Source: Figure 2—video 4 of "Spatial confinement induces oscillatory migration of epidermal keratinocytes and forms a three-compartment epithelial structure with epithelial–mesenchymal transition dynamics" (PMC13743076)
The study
The authors grow keratinocytes, the main cells of the epidermis, on membranes with pores of different sizes, most of them narrower than the cells (typically 10–20 µm across), and ask how non-cancerous epithelial cells behave when confined in small spaces.

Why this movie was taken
It is part of a live-imaging comparison of cells on 3.0 µm and 8.0 µm pores; this file is the 8.0 µm case, in high-magnified view. The cells are LifeAct-KCs, a HaCaT human keratinocyte line stably expressing GFP-LifeAct (green), which labels F-actin in living cells. No drug or gene knockout is described for this movie. The membrane was pre-coated, and imaging began after 6 h of incubation from seeding, on a confocal microscope at 37°C and 5% CO2, with focus at the level where cells enter the pores. The grey background is not explained in the caption, and no structure is labelled in the frames. Single panel; images 1 min apart; printed clock (hour:minute) from 00:00 to 00:29; scale bar 10 µm. The file repeats frames (113 frames, about 30 distinct).

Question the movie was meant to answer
How does the actin signal at each pore change over time when the pores are 8.0 µm wide?

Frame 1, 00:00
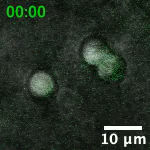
Keratinocytes sit on a perforated membrane and can push part of their body into openings narrower than themselves. Beneath the plasma membrane lies the actin cortex, a thin F-actin mesh that myosin II can contract. Actin polymerisation can drive a protrusion into a pore, while cortical tension can hold the cell surface back or retract it. LifeAct reports where F-actin accumulates, but not whether it is pushing or contracting. The movie asks whether actin in an 8 µm pore, wide enough for a large portion of a cell, stays steady, builds up or comes and goes.

Two sites are in view: a single round pore and a two-lobed opening, probably two pores that overlap, as happens in track-etched membranes. The pale discs with dark rims are most likely the pores in transmitted light, so their brightness should not be read as actin. F-actin is already present but unevenly spread six hours after seeding: LifeAct is weak along one side of the single pore and stronger in one lobe of the double opening, mainly against its outer wall. Cell material has therefore probably reached the focal plane there, contacting one side of the wall first. No closed actin ring surrounds either opening, and one frame cannot show whether these patches are growing or shrinking.

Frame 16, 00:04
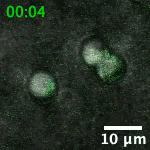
Actin at the single pore rises abruptly rather than building up steadily. The cell's F-actin there stays faint along one wall for about three minutes, then within the last minute condenses into a distinct patch a few micrometres long, on the side facing the double opening. Actin filaments can assemble this fast, so local polymerisation in a cell edge at the wall is plausible. A protrusion already rich in actin could equally have slid down into the focal plane, and LifeAct cannot separate the two. The patch covers only part of the wall, so there is still no contractile-looking ring around the pore.

In the double opening, F-actin persists in the same lobe but shifts modestly: it is less concentrated at the far outer wall and more evident along the edge toward the junction between the lobes. The cell cortex there is probably remodelling, though the signal is noisy. Both sites gain some LifeAct in this minute, but unequally: it more than doubles at the single pore's wall and rises only about 15% across the occupied lobe, while the pore outlines stay as sharp as before. A shared shift in focus could therefore contribute but is unlikely to explain the patch.

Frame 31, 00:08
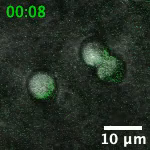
The cell's F-actin at the single pore is now spreading along the wall instead of vanishing after its abrupt appearance. The compact patch extends to one side within one to two minutes, forming a crescent over about a third of the rim by 00:06. The crescent then persists to 00:08, somewhat more diffuse. Cortical actin in other cells turns over within about a minute, so a structure lasting this long probably depends on continued assembly. The cell may be extending its contact along the wall, with new actin forming at that edge. A slanted protrusion moving deeper would also bring more of its cortex into the focal plane. The opposite wall stays low in LifeAct, so there is still no closed ring that could constrict like a purse string.

In the double opening, the occupied lobe keeps its actin, now clearest at the junction edge and outer rim. The other lobe shows little, so the cell probably still occupies the opening unevenly.

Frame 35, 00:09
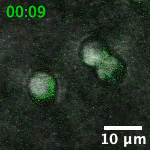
The cell's cortex at the single pore reinforces its F-actin within one minute, on the same wall where it was already enriched. LifeAct, which had grown diffuse by 00:08, becomes denser on the side facing the double opening and reaches slightly further along the adjoining wall, covering a little under half the rim. So the actin there is sustained but fluctuating in strength. A renewed burst of polymerisation is plausible, and myosin II could also be compacting existing filaments. More of the protrusion moving into focus would look similar. The crescent's straight inner edge is probably a compression artefact, not a taut actin cable. The opposite wall remains low, so assembly is still one-sided.

In the double opening, F-actin stays in the same lobe without a matching surge and looks slightly sparser at the outer wall, a change close to the noise. This mismatch favours local control of actin at each pore over a field-wide focus shift.

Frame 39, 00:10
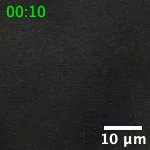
The cells' actin cannot be read at this minute. LifeAct is lost at both sites, but so are the pores themselves, and holes in a solid membrane do not close and vanish within a minute. Retraction of the protrusions or a sudden collapse of F-actin would empty the pores of signal yet leave their outlines, so the likely cause is a jump in focus or a failed exposure, not a cell response. This blank should not be counted as an "off" phase of the actin.

The cell at the single pore had just reinforced its one-sided crescent, and whether that F-actin is still growing, holding or already disassembling is unknown. The loss also shows that imaging conditions can change abruptly here, so the earlier focus caveat matters more. Even so, the pore outlines remained visible during those earlier changes, which still favours local differences in actin. The next usable comparison is with 00:09, once the pores are visible again.

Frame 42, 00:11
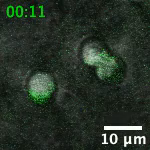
The cells kept their F-actin through the blank minute: the same pores return with LifeAct at both sites, so 00:10 was an imaging failure, not a collapse of actin. At the single pore, the strongest F-actin now lies along the wall turned away from the double opening, with a weaker arm reaching up the side facing it. Compared with 00:09, the cell has moved its main actin accumulation roughly 60–70° around the wall, continuing the spread in that direction since 00:06. Assembly along the adjoining wall with loss at the older site could do this within two minutes. The pore outlines come back in the same place and about as sharp as before, so a different focal depth is a less likely cause, although a tilted protrusion that turned or slid in the pore would look similar. The far wall remains low, so there is still no closed ring.

In the double opening, the cell retains diffuse F-actin in the occupied lobe and at the junction. Faint signal also reaches the near edge of the other lobe, perhaps because the protrusion is spreading across, though one frame after the interruption cannot establish that.

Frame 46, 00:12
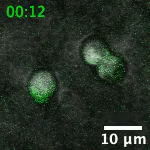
The cell at the single pore holds its F-actin on the wall it occupied after the interruption, so the new position has now lasted at least a minute and is not a one-frame oddity. LifeAct still marks a thick crescent on the side turned away from the double opening, slightly patchier than before, with a weaker arm up the adjoining wall. Continued assembly balancing disassembly would keep it there. The far wall stays low, so the cell still shows one-sided enrichment rather than a constricting ring.

In the double opening, the cell's actin thins at the junction and along the near edge of the other lobe, while diffuse signal remains across the occupied lobe out to its outer wall. The possible spread into the other lobe at 00:11 is therefore not supported; it may have been a brief extension that withdrew. Both pores slide sideways together by about 0.4 µm in this minute without losing sharpness. That is drift of the whole membrane, and it does not account for the redistribution within the opening.

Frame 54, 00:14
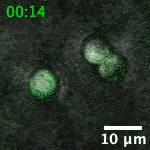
The cell at the single pore changes from one-sided to nearly all-round F-actin. Between 00:12 and 00:13 LifeAct climbs both side walls as the dense crescent thins. By 00:14 it also reaches the formerly low far wall, leaving a gap or weak stretch on one side and a paler centre. This is the closest the cell has come to a ring. Total signal in the pore rises by less than a fifth meanwhile, so much of the change is spreading along the wall. The likeliest reading is that its protrusion now touches most of the wall, so the focal plane cuts its actin-rich cortex in cross-section, with new filaments assembling along the fresh contact. A contractile actomyosin ring could look the same, but no tightening is visible and myosin is not labelled.

In the double opening, the cell's actin gathers across the junction at 00:13 and remains there at 00:14, mainly on the wall facing the single pore, while the occupied lobe and its outer wall stay about level. Both pores drift sideways together but keep their sharpness, so the rim-wide gain at one site is unlikely to be a focus effect.

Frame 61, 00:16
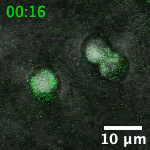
The cell at the single pore keeps its near-complete F-actin band for at least two more minutes, so the rim-wide state at 00:14 was not a passing flicker. By 00:16 LifeAct forms a broad, uneven collar around a paler centre, with strong signal on both side walls and a looser arc on the side turned away from the double opening. The weak stretch left at 00:14 has nearly doubled, though it and the far wall remain the faintest parts of the band. This fits a protrusion pressed against most of the wall, its actin cortex renewed by continuing assembly. The collar's outer edge does not visibly narrow, so there is still no evidence of purse-string constriction.

In the double opening, the cell's actin strengthens at the junction on the wall away from the single pore, with signal on both sides of the notch at 00:15. By 00:16 it clearly favours that wall, with weaker signal around the outer rim of the occupied lobe. Local cortical assembly probably shifts along the wall. The openings drift sideways together by about 0.3 µm while staying sharp, and the double opening's gain is small beside the single pore's, so a shared focus change is a poor explanation.

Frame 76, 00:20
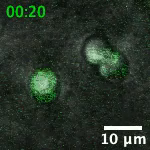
The cell at the single pore now sustains F-actin around the whole wall. LifeAct fills in the far wall from 00:17 and peaks at 00:19 in a dense arc running from the side facing the double opening round to the side turned away. It then evens out by 00:20, when the formerly low far wall carries as much signal as the rest and the total falls by about an eighth. Signal in the pore's middle also rises by more than half at 00:17 and stays up, so the centre is no longer empty even though it looks pale under the transmitted light. A rim-wide state lasting about six minutes, with local surges of a minute or so, suggests a cortex pressed against the wall and continually rebuilt rather than a fixed cable. The collar stays about 8 µm across, so if myosin II is pulling on it, it is not visibly narrowing the cell there.

In the double opening, the cell's actin stays shifting. By 00:20 it is concentrated near the junction, on the wall away from the single pore, with a smaller outer-wall patch. LifeAct also climbs in the other lobe, to about half again its level at 00:16, so cell material is probably spreading into it. The single pore loses signal as that lobe gains, which points to local rather than shared changes.

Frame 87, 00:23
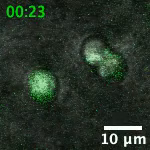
The cell at the single pore no longer confines its F-actin to a collar: LifeAct now extends across the opening. At 00:21 it surges on the far wall and the side wall away from the double opening, as the wall first occupied weakens. It evens out by 00:22, and by 00:23 the signal in the middle exceeds that at the rim, while the rim itself holds steady. A likely reading is that the focal plane now cuts through the rounded tip of the protrusion, showing its cortex face-on. The tip could have moved, new actin could have assembled across it, or more cytoplasm could have entered the plane, since LifeAct also binds unpolymerised actin (PMC7717565). A closing purse string is less likely, because the occupied area stays close to 8 µm across and the signal fills in without an inward-moving ring.

In the double opening, the cell's actin reaches its strongest yet at the junction at 00:21, then drops back within a minute as the outer wall of the occupied lobe brightens briefly at 00:22. LifeAct in the other lobe holds its raised level, higher along the side near the junction, so the cell now probably occupies both lobes, though unequally.

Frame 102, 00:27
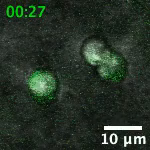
The cell at the single pore now fluctuates from minute to minute in how much F-actin lies across the middle of the opening. LifeAct still spans the pore at 00:24, becomes patchier at 00:25 with two dense sites on opposite walls, covers the middle again at 00:26, and by 00:27 is clearer around the rim than in the centre. Actin across the protrusion's tip may be assembling and disassembling, or the tip may move by a micron or so relative to the focal plane. The densest actin at 00:25–00:27 stays on the far wall, along the stretch that was the last to be covered, while the walls occupied first now carry about half as much. The cell has therefore shifted its enrichment across the pore, not simply added to the original crescent. The outer edge holds, which again speaks against a closing purse string.

In the double opening, the cell keeps diffuse F-actin in both lobes, more in the one occupied from the start. Its junction concentration is strong at 00:24 and weak by 00:27, when LifeAct is slightly more evident along the outer wall. Actin therefore persists at both sites while its arrangement keeps changing.

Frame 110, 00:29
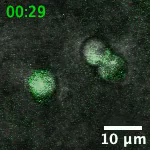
The cell at the single pore loses F-actin from the side walls it occupied first, so by 00:29 the collar of 00:27 is blurred. LifeAct in the middle rises only slightly, but the wall facing the double opening and the adjoining crescent fade by about a third while the far wall stays strong, and the opening looks more evenly filled. Cortex along the older contact may be disassembling, or the tip may have shifted by a micron or so. The occupied area again does not close inward.

In the double opening, the cell gathers actin at the junction from 00:28, mainly on the wall away from the single pore, and its outer-wall signal weakens by 00:29. LifeAct in the other lobe stays near the level it reached at about 00:20, well above that of the first ten minutes, so a lasting spread across the junction is likely.

Across the half hour, actin in these wide pores persists and rearranges within minutes, without a clear on–off cycle. At the single pore it builds up from one-sided to rim-wide, peaks at 00:19, then stays high while falling by about a quarter, as its densest part moves to the opposite wall and the middle fills and clears. LifeAct alone cannot say how much of this is contractile.

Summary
Keratinocytes probably push actin-rich protrusions into these openings. Actin polymerisation can extend a protrusion, and myosin II can tension its cortex; LifeAct reports only where actin is. At 00:00 the cell at the single pore shows faint F-actin along one wall. A patch appears abruptly by 00:04, spreads into a crescent by 00:06 and strengthens at 00:09. After a failed frame at 00:10, the main accumulation lies further around the wall (00:11–00:12). F-actin then climbs both sides, nearly encircles the pore by 00:14, forms a full but uneven collar by 00:16 and peaks at 00:19. The middle fills at 00:23, then clears and refills within minutes, while the densest actin moves to the wall opposite the first patch (00:25–00:29). This suggests a protrusion coming to touch the whole wall while its cortex is continually rebuilt. The double opening keeps most F-actin in one lobe, shifting between junction and outer wall, but LifeAct in the other lobe rises by about half to double by 00:20 and stays up. The occupied area never visibly closes inward, so purse-string constriction is unsupported.

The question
In these 8.0 µm pores, actin persists and rearranges over one to several minutes, without a clear on–off cycle. At the single pore its total also rises about sevenfold to 00:19, then falls by about a quarter by 00:29. The double opening gains only about a third. In the companion 3.0 µm movie, by contrast, small LifeAct spots flare and vanish, mostly within one to six minutes, at sites that are otherwise near background; display settings may differ between the files. The movie answers the question partly: the changes at the single pore are clear, but there are only two sites, one irregular, seen for half an hour. The signal is noisy, 00:10 is unusable, and a single focal plane cannot separate assembly from movement of the protrusion. The membrane drifts sideways by about a micron, but the outlines stay sharp and the two sites do not rise and fall together, so a shared focus change is unlikely to explain the main events.

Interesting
1. The cell's densest actin moves around the wall (00:09 to 00:12) and ends opposite where it began (00:25–00:29). This could be a travelling assembly wave or a tilted protrusion turning. Confidence in the shift is moderate to high, since the pore outlines return unchanged after 00:10; the cause is open. Fast z-stacks with LifeAct and a membrane marker would distinguish these, and Arp2/3 inhibition would test whether branched actin drives it.

2. The actin signal over the middle of the single pore rises and falls within minutes (high at 00:23 and 00:26, lower at 00:25 and 00:27), perhaps through cortical pulses over the protrusion's tip. I am fairly confident of the pattern but not of its cause, since tip movement of a micron or cytoplasmic LifeAct could mimic it. Volumetric imaging with a myosin II reporter, with and without blebbistatin, would test this.

3. Actin in the double opening repeatedly gathers near the junction (00:11, 00:16, 00:21, 00:24), so wall curvature may bias cortical assembly; the actin regulator WAVE associates with saddle-shaped membrane in other cells, though at a much finer scale (PMC8185649). Confidence is low from one opening. Fabricated single and fused pores, imaged with WAVE or BAR-protein reporters, would test it.

